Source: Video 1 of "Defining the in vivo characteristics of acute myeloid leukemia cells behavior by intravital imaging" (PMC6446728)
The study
The authors image the skull (calvarium) bone marrow of living mice carrying MLL-AF9-driven acute myeloid leukemia (AML), with Notch1-driven T-ALL as comparison, and test chemotherapy and the CXCR4 antagonist AMD3100.

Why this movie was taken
To follow AML cells in the same marrow areas before and after AMD3100 (4 mg/kg, i.v.). The first part is early "seeding" disease without chemotherapy; the second is cells remaining after chemotherapy. Title cards separate the sections. Red: AML cells; green: Flk1-GFP+ endothelial cells; blue: Cy5-dextran inside vessels (its first frame is copied throughout, so blue carries no time information). Maximum projections of 3D stacks, every 3 min, for 90 min before and 180 min after AMD3100, played at 10 frames per second. The last frame's clock reads 180 min. Scale not given.

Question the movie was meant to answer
How do AML cells in the marrow behave at each disease stage, and does their behaviour differ before and after AMD3100?

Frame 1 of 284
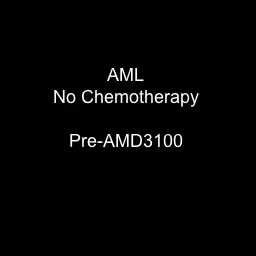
The system is the bone marrow inside the skull of a living mouse, newly colonised by acute myeloid leukemia driven by the MLL-AF9 fusion, which keeps myeloid progenitors self-renewing instead of maturing. The leukemia cells share the marrow with a network of thin-walled sinusoids and arterioles; Flk1-GFP marks their endothelium and Cy5-dextran fills their lumens, although in this early-disease part the dextran image is a single copied frame and cannot report later changes in flow or leakage. From other work, marrow stromal cells, especially perivascular ones, secrete CXCL12, which acts through CXCR4 on haematopoietic and many leukemic cells to promote migration, integrin-mediated adhesion and retention. The dependence may differ here: in mouse MLL-AF9 leukemia, CXCR4 signalling is needed to sustain the disease, yet homing to marrow does not need CXCR4 and disease develops without host CXCL12 [PMC8109054]. AMD3100 blocks CXCR4 and mobilises normal progenitors into blood within about an hour or a few hours. The experiment therefore asks whether AML cells depend on that signal to hold their position or to move: blockade might release them into vessels, alter their crawling, or do little if other adhesions hold them.

No cells are visible yet. The title card sets the state as AML without chemotherapy, before AMD3100, so CXCR4 signalling has not been blocked by the drug. The coming 90 minutes should supply the baseline motility of early seeding cells, against which any drug response must be judged.

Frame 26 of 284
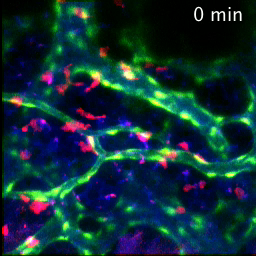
Early AML has seeded this marrow without filling it: leukemia cells sit singly or in small groups among connected Flk1-GFP vessels, many touching or overlapping the endothelium and others lying in the spaces between. This is compatible with recent arrival through vessel walls or retention by perivascular CXCL12, but the vessels are so dense that closeness alone cannot show a preferred niche, and the maximum projection cannot separate cells inside a lumen from those above or below it.

Cell shape hints at behaviour. Several AML cells are drawn out or irregular, such as the thin one between the wide oblique vessel and the narrower branching one, as expected of amoeboid crawling through tight spaces; others are compact. Only movement over the next 90 minutes can confirm this. Some extravascular bodies carry both the AML and dextran signals, and a few are branched, so some may be macrophages that took up dextran, or autofluorescent cells, rather than leukemia.

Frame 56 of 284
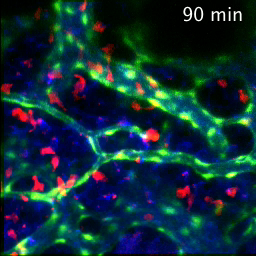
Before any drug, these AML cells are vigorously crawling. Over 90 minutes nearly every one has moved or been replaced by another while the endothelial network stays put: after 15 minutes only about 18% of the leukemia-covered area still overlaps its earlier position, against about 89% for endothelium, so this is cell migration rather than tissue drift. Individual cells alternate between compact and stretched, tailed forms, as expected of actomyosin-driven amoeboid movement.

The clearest case is at the tip of the branching vessel. From 60 minutes a long thread links the leukemia cell there to a second one near the wide vessel; it stretches to its longest at 69 minutes and is gone at 72, when the tip cell has rounded up. That suits a tail or intercellular strand pulled thin as the second cell crawls away. The body at the tip is lobed again at 78–87 minutes and round at 90, so it is pausing or remodelling, with no division seen.

Vessel contact is mostly brief: the cells at the vessel fork leave within 15 minutes, others gather and disperse along the lower vessel, and the vessel-ringed pocket that was empty at the start gains two. The vessel tip is an exception, occupied almost throughout, probably by changing cells. Firm anchoring in one perivascular niche is therefore unlikely for most, although CXCL12 may still guide or speed the crawling.

The branched figure beside the wide vessel was gone by 15 minutes, so it was probably motile leukemia cells rather than a resident macrophage; small fixed flecks remain better candidates for autofluorescence or dextran uptake.

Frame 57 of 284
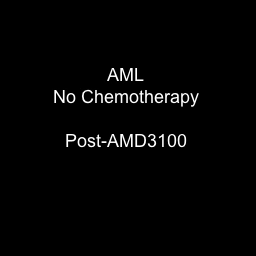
The same mouse marrow now passes from its untreated state to CXCR4 blockade: the card announces early AML after AMD3100, still without chemotherapy. No cells are visible, so no response can be read yet, and the time between injection and the first image is not stated.

AMD3100 occupies CXCR4 and prevents CXCL12 from triggering Gi signalling, which normally activates integrins and polarises the actin cytoskeleton. Given intravenously, it should reach marrow through the leaky sinusoids within minutes, and in mice normal progenitor mobilisation peaks at about an hour, so 180 minutes should cover the main effect.

The baseline sharpens the test. If CXCL12 mainly powers the crawling, cells should round up and slow; if it mainly retains them, they should thin out. Unchanged crawling would point to intrinsic actomyosin activity or other cues. Because cells already left and entered this field before treatment, a single disappearance will not demonstrate mobilisation.

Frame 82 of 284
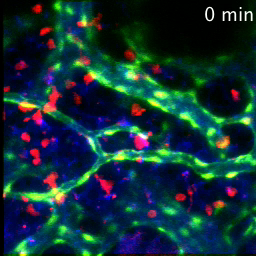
The AML population is still in place as the post-AMD3100 recording opens: dozens of leukemia cells remain scattered through the same vessel network, beside endothelium and in the spaces between, with no obvious emptying. The clock restarts at 0 min, so this is the starting point for the drug response and not yet evidence of resistance to mobilisation; CXCR4 may have been blocked only briefly.

Many cells also keep the irregular shapes seen during baseline crawling. One below the lower vessel has a broad body with a narrow extension toward the endothelium, and others are drawn out or clustered where vessels meet. Such polarity suggests that their actomyosin machinery is still engaged, although shape alone cannot show movement. Two compact cells touch in the space to the left of the fork; they could be recent daughters or a chance encounter. Whether the cells now slow, leave or keep exchanging places must come from the next 180 minutes.

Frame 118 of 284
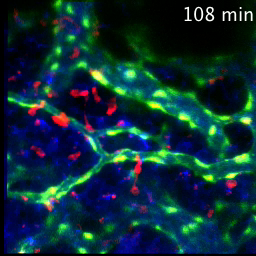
AML cells keep crawling under CXCR4 blockade, about as briskly as before. Over 108 minutes they change shape and exchange places among stationary vessels, and after 15 minutes only about a fifth of the leukemia-covered area still overlaps its earlier position, close to the pre-drug value. CXCL12–CXCR4 signalling therefore seems not to be their essential motor, assuming AMD3100 reached its target. They have not generally rounded up. The body inside the vessel arch at 72 minutes lies over the lower vessel by 78, protrudes beyond it at 87 and becomes a dumbbell straddling it at 90–93; by 108 leukemia cells stretch away below, two bodies joined by a thin strand. This suggests crossing over, under or through the vessel, but the projection cannot show transendothelial migration.

The population also thins, and early. The leukemia-covered area falls within the first 18 minutes, is about a third below its pre-drug average at 36 and about 40% below by 108; the two vessel-ringed pockets empty by 18 minutes. Endothelium stays almost equally bright, so a change of depth or weaker signal does not explain the early fall. Its timing suits partial mobilisation by AMD3100, but cells were not seen entering blood, and crawling out of the imaged volume, ordinary turnover or more compact cells could contribute.

Cells keep gathering at the left vessel junction until 90 minutes, then spread along its branch, so some vessel contact survives blockade, perhaps through integrins or other cues.

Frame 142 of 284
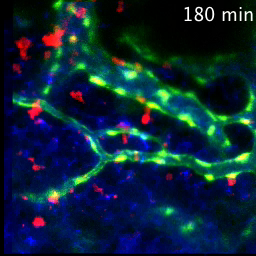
AML cells remain motile to the end of the three-hour recording, strengthening the view that crawling does not require sustained CXCR4 signalling if the blockade lasted. In the marrow space beside the wide vessel, leukemia cells become branched at 144 minutes, stretch toward the endothelium at 168 and are compact at 180, as expected if actomyosin keeps remodelling them. Others reach the arched branch near the fork from about 144 minutes and form a bright cluster over it at 162–174 that has largely dispersed by 180, another brief vessel contact.

The population does not simply keep draining into blood: total leukemia-covered area stays roughly level from 108 minutes. From 132 minutes, a bright cell or small group at the upper end of the wide vessel appears to move stepwise away from it into the marrow, and another gathers at the vessel edge by 180. The projection cannot show whether any exited the lumen. Contact is uneven: the left vessel junction stays occupied, probably by changing cells, while one compact cell under the lower vessel barely moves, perhaps held by integrins.

Leukemia signal recovers in the upper marrow after about 132 minutes to nearly its pre-drug level, but is lost in the lower marrow, where the deep endothelium fades from about 126 minutes. A shift in imaged depth could produce both, so neither the late recovery nor the late loss can be read as a drug response; the earlier thinning came before this fading.

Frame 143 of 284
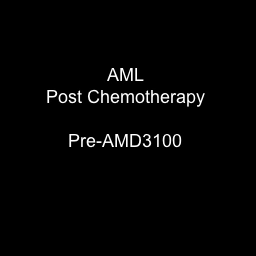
The system now changes from early seeding disease to AML that has survived chemotherapy, again before CXCR4 blockade. The card shows no cells, so survival numbers, motility and vessel condition cannot be read yet. The drugs and the time since treatment are not stated. This is probably a different mouse or marrow area, so comparison with the first part is less direct than before versus after AMD3100.

AML regimens typically damage DNA in cycling cells. Survivors may be slow-cycling, better at repair, or sheltered by stroma. In other work, cytotoxic injury can dilate or disrupt sinusoids and raise marrow CXCL12 or leukemic CXCR4, which could strengthen retention. Survivors that depend on a protective niche should stay beside particular vessels or stroma; survivors selected by intrinsic resistance could keep crawling and exchanging places as untreated cells did. Crawling alone would not exclude brief stromal protection. This recording supplies the new baseline for AMD3100.

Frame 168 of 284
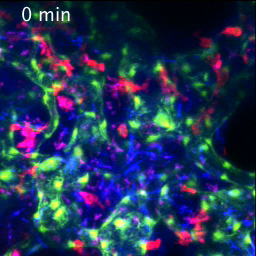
The AML cells that survived chemotherapy are still scattered through this marrow as singles and irregular groups, some against endothelium and others in the spaces between, so survival here is not visibly confined to one vascular niche. Several look polarised, including a body with a narrow tail between two broad vessels in the lower marrow, while an oval cell in the central marrow is compact. The survivors may therefore still crawl, but a single time point cannot show it.

The vessels look abnormal: some are broad, with plump, very bright Flk1-GFP-positive bodies, and dextran lies diffusely outside the endothelial outlines. That fits leaky, dilated sinusoids, possibly from cytotoxic damage, but AML itself makes marrow vessels leaky in other mouse work [PMC5598545], sinusoids leak normally, dextran also lay outside vessels in the early-disease area, and this area has no pre-treatment image.

The many small flecks carrying at least as much dextran as AML signal are probably phagocytes, debris or autofluorescence, so they should not be counted as surviving leukemia. The lower tailed body, the body beside the curved vessel and the group in the vessel-ringed pocket also carry unusually strong dextran signal, so they could be phagocytes holding leukemic material; the oval cell and most cells along the upper vessels carry less.

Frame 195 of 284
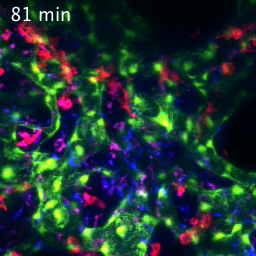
Many AML cells that survived chemotherapy are actively crawling before any CXCR4 blockade, so survival has not left them immobile. Along the upper vessels they rearrange within 12–15 minutes: a chain reaches toward the central marrow pocket at 39 minutes, and a long, thin cell appears at 69. The oval cell creeps to a vessel edge by 54 minutes and along it by 60, overlies the broad vessel from 63 to 75, returns to the same edge at 78 and is then lost from view. It may have crossed above, below or inside the vessel, but its slow reshaping there for about 12 minutes does not look like a cell carried off by flow. Such passages therefore happen without AMD3100.

Movement is uneven. One body beside the curved left vessel, the group in the adjoining vessel-ringed pocket and the tailed body in the lower marrow reshape but barely travel. Adhesion could hold them, but all three carry more dextran relative to their AML signal (about 0.55–0.65 at 81 minutes) than most crawling cells (about 0.3–0.4), so some or all may be macrophages containing leukemic material rather than anchored survivors.

The dextran signal falls by about 40% over 81 minutes and dextran-positive bodies reshape, so unlike in early disease this is a changing record, not a copied frame. Clearance or uptake is possible, but so is bleaching.

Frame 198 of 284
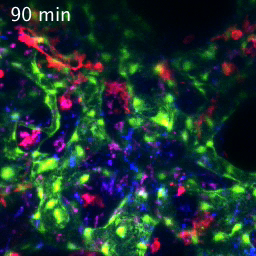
The pre-AMD3100 baseline for these post-chemotherapy cells ends with AML cells still remodelling strongly, fastest along the upper vessels. There, one bright body sends a tail toward a vessel tip at 84–87 minutes, and by 90 minutes a strand instead bridges to neighbouring leukemia and curls around a small gap. Such a switch within 3 minutes suits amoeboid protrusion and retraction, perhaps with cells following a shared perivascular path, although the projection cannot tell one stretched cell from several overlapping ones.

Elsewhere, the strand in the central marrow pocket draws back into a broader arch, and two rounded cells in the lower marrow become irregular. One cell near the lower vessels vanishes between 81 and 84 minutes; it may have entered blood or left the imaged depth.

The dextran-rich body beside the curved vessel, the group in the vessel-ringed pocket and the tailed body in the lower marrow still hardly travel. AMD3100 will therefore meet a mixed population, so mobile and stationary cells should be judged separately, remembering that the stationary ones may include phagocytes.

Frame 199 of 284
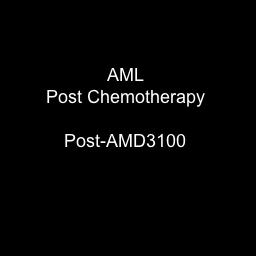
The AML cells that survived chemotherapy now pass from their baseline to CXCR4 blockade, but the card shows no cells, so no response can be read yet.

The chemotherapy-treated marrow could change the drug's effect in either direction. Leaky sinusoids should let AMD3100 in easily and may ease cell exit, whereas any rise in CXCL12 or CXCR4 after chemotherapy would make survivors more dependent on this axis. AMD3100 acts briefly: in mice, blood leukocytes peak about 2 hours after injection and are back to baseline by 4 [PMC7017167], so early changes will be more telling than late ones.

The two groups make different predictions. If CXCR4 signalling keeps integrins such as VLA-4 active, anchored leukemia cells among the stationary group should loosen and travel or disappear; dextran-laden macrophages should probably stay, so simple persistence would not prove CXCR4-independent anchorage. If crawling along the upper vessels is largely CXCR4-independent, as early disease suggested, it should continue.

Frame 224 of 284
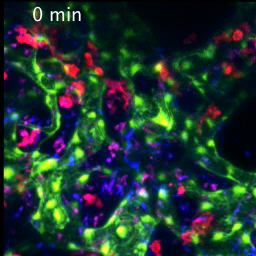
The AML cells that survived chemotherapy still occupy the marrow as the post-AMD3100 recording opens, so there is no sign yet of mass release. The clock reads 0 min and the delay since injection is unknown, making this the starting point for the response rather than evidence of resistance.

Both groups defined in the baseline are present. Leukemia cells remain concentrated along the upper vessels, some compact and others lobed, while a cell near the right-hand vessels trails a long, thin tail, suggesting that it is still polarised by actomyosin; motion must confirm this. The group in the vessel-ringed pocket and the body beside the curved vessel also remain, so any loosening of CXCR4-dependent adhesion is not yet apparent.

The arch in the central marrow pocket surrounds material carrying both AML and dextran signals. This could be a macrophage handling leukemic debris, or an AML cell overlying one, so its later behaviour should not be read as a survivor's drug response.

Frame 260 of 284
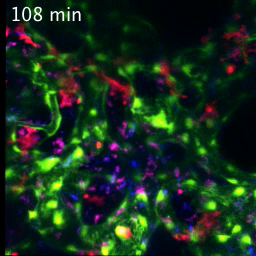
AML cells that survived chemotherapy keep crawling through the first 108 minutes of CXCR4 blockade, so, as in early disease, CXCR4 signalling does not look like their essential motor. Along the upper vessels, compact cells cluster by 18 minutes, form a strand over the broad vessel into the central pocket at about 30–36, separate by 54, rebuild the strand by 81–90 and break it up again by about 105. This repeated route suggests a shared perivascular path or overlapping cells. The leukemic arch in the pocket reshapes while dextran-positive flecks persist beneath it, favouring motile AML cells over a macrophage.

The stationary group is not released: the cells in the vessel-ringed pocket, the body beside the curved vessel and the lower-marrow body reshape but stay. Integrins could hold them, but their strong dextran signal means that macrophages would do the same.

Several compact cells overlie vessels. One is at the broad vessel's edge at 15 minutes, over it at 18–21, at its lower end by 24 and gone by 30; another lies beside a bright endothelial body at 72; a third enters the outline of the lower broad vessel at 105–108. A similar passage occurred before AMD3100, so these are not specific evidence of mobilisation. A small one appears over the base of the broad vessel at about 93 minutes and stays put. The leukemia-covered area falls by about a quarter over 90 minutes, no more than it fell during the baseline.

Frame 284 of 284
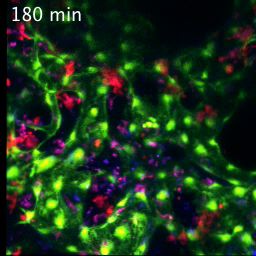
AML cells that survived chemotherapy are still crawling three hours into the AMD3100 recording, with no mass release: their covered area is about the same at 180 minutes as at 108, although CXCR4 may no longer be fully blocked. Over the broad upper vessel, the strand remnant draws back into a lobed cluster by 144 minutes. Beside the curved vessel, a cell appears at about 153–156 minutes and the body below it spreads into an arch at 168.

The group in the vessel-ringed pocket stays, and leukemic signal overlies the adjoining endothelium from 111 minutes, either from that group or from cells arriving alongside it. Its persistence does not need sustained CXCR4 signalling, but its dextran content leaves open that phagocytes form part of it. The cell over the lower broad vessel leaves by its far edge at 114 minutes. Compact cells appear briefly in the lower right pocket at 144 minutes and the central marrow at 153–156, while the small one over the base of the broad vessel stays fixed to 180. They could be in vessels or passing through the imaged depth, so mobilisation remains unproven.

One very bright Flk1-GFP-positive body keeps its processes until about 117 minutes, pulls them in and condenses by 126, and shrinks by about 60% to a row of beads at 174–180. A thin process with leukemic signal reaches it only from about 162, after condensation began. Endothelial death, from chemotherapy injury or imaging, fits best, with possible later clearance by a phagocyte.

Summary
MLL-AF9 AML cells share skull marrow with a Flk1-GFP-positive vessel network, and in this movie they move through it restlessly. In early disease without chemotherapy, nearly every cell reshaped, moved or was replaced within 90 minutes while vessels stayed put, which fits amoeboid, actomyosin-driven crawling. After AMD3100, which should block CXCL12–CXCR4 signalling, crawling continued for 180 minutes at a similar pace: about a fifth of the leukemia-covered area still overlapped itself after 15 minutes, as before. The population thinned early, however, by about a third at 36 minutes and 40% at 108, while endothelium stayed almost equally bright. The deep endothelium faded from about 126 minutes, so later local gains and losses are unreliable.

After chemotherapy, leukemia cells lay among broad, abnormal-looking vessels. Cells along the upper vessels changed shape within 3 minutes, while other bodies reshaped but barely travelled. Both behaviours persisted through 180 minutes after AMD3100: an upper strand formed at 30–36 minutes, separated, re-formed by 81–90 and broke again. The leukemia-covered area fell no faster than during its own baseline. CXCR4 signalling therefore seems not to be essential for crawling. Its role in anchorage is open, because the stationary bodies carried the most dextran and may include macrophages.

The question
The movie answers it partly. Early AML cells crawl widely and touch vessels mostly briefly (frames 26–56); post-chemotherapy tissue holds mobile cells and nearly stationary bodies (frames 168–198). AMD3100 produced no obvious arrest at either stage (frames 82–142 and 224–284). The rapid early thinning fits partial mobilisation, and the authors' companion video 3 is titled as showing AMD3100-promoted intravasation, but the early AML signal there falls more gradually, and here no entry into blood was seen. A vessel passage also occurred before the drug. Projection hides entry into vessels, CXCR4 occupancy and blood AML counts are not shown, and there is no vehicle control. Comparison between stages is weaker still, because these are different marrow areas, probably in different mice.

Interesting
First, one bright Flk1-GFP-positive body pulled in its processes and condensed by 126 minutes after AMD3100, then ended as beads (frame 284). This could be endothelial death with later phagocytic clearance. I am fairly sure it fragmented, unsure why. Live annexin V and macrophage labelling, with untreated and low-light controls, would test it.

Second, early AML thinned within 36 minutes of the first post-drug image without slowing. In mouse MLL-AF9 leukemia, disease develops without host CXCL12 [PMC8109054], so blockade might loosen retention in some cells and leave crawling to other cues. I am fairly sure of the fall, unsure of its cause. Vehicle-injected mice, 3D tracking and timed blood counts would test it.

Third, AML cells repeatedly formed strands or chains along or across vessels, and one pair was joined by a long thread that was lost between 69 and 72 minutes before AMD3100. Cells may follow one another or a shared perivascular path. I have low confidence, because overlap could mimic contact. Multicolour AML cells, tracked in 3D against randomised paths, would distinguish these.

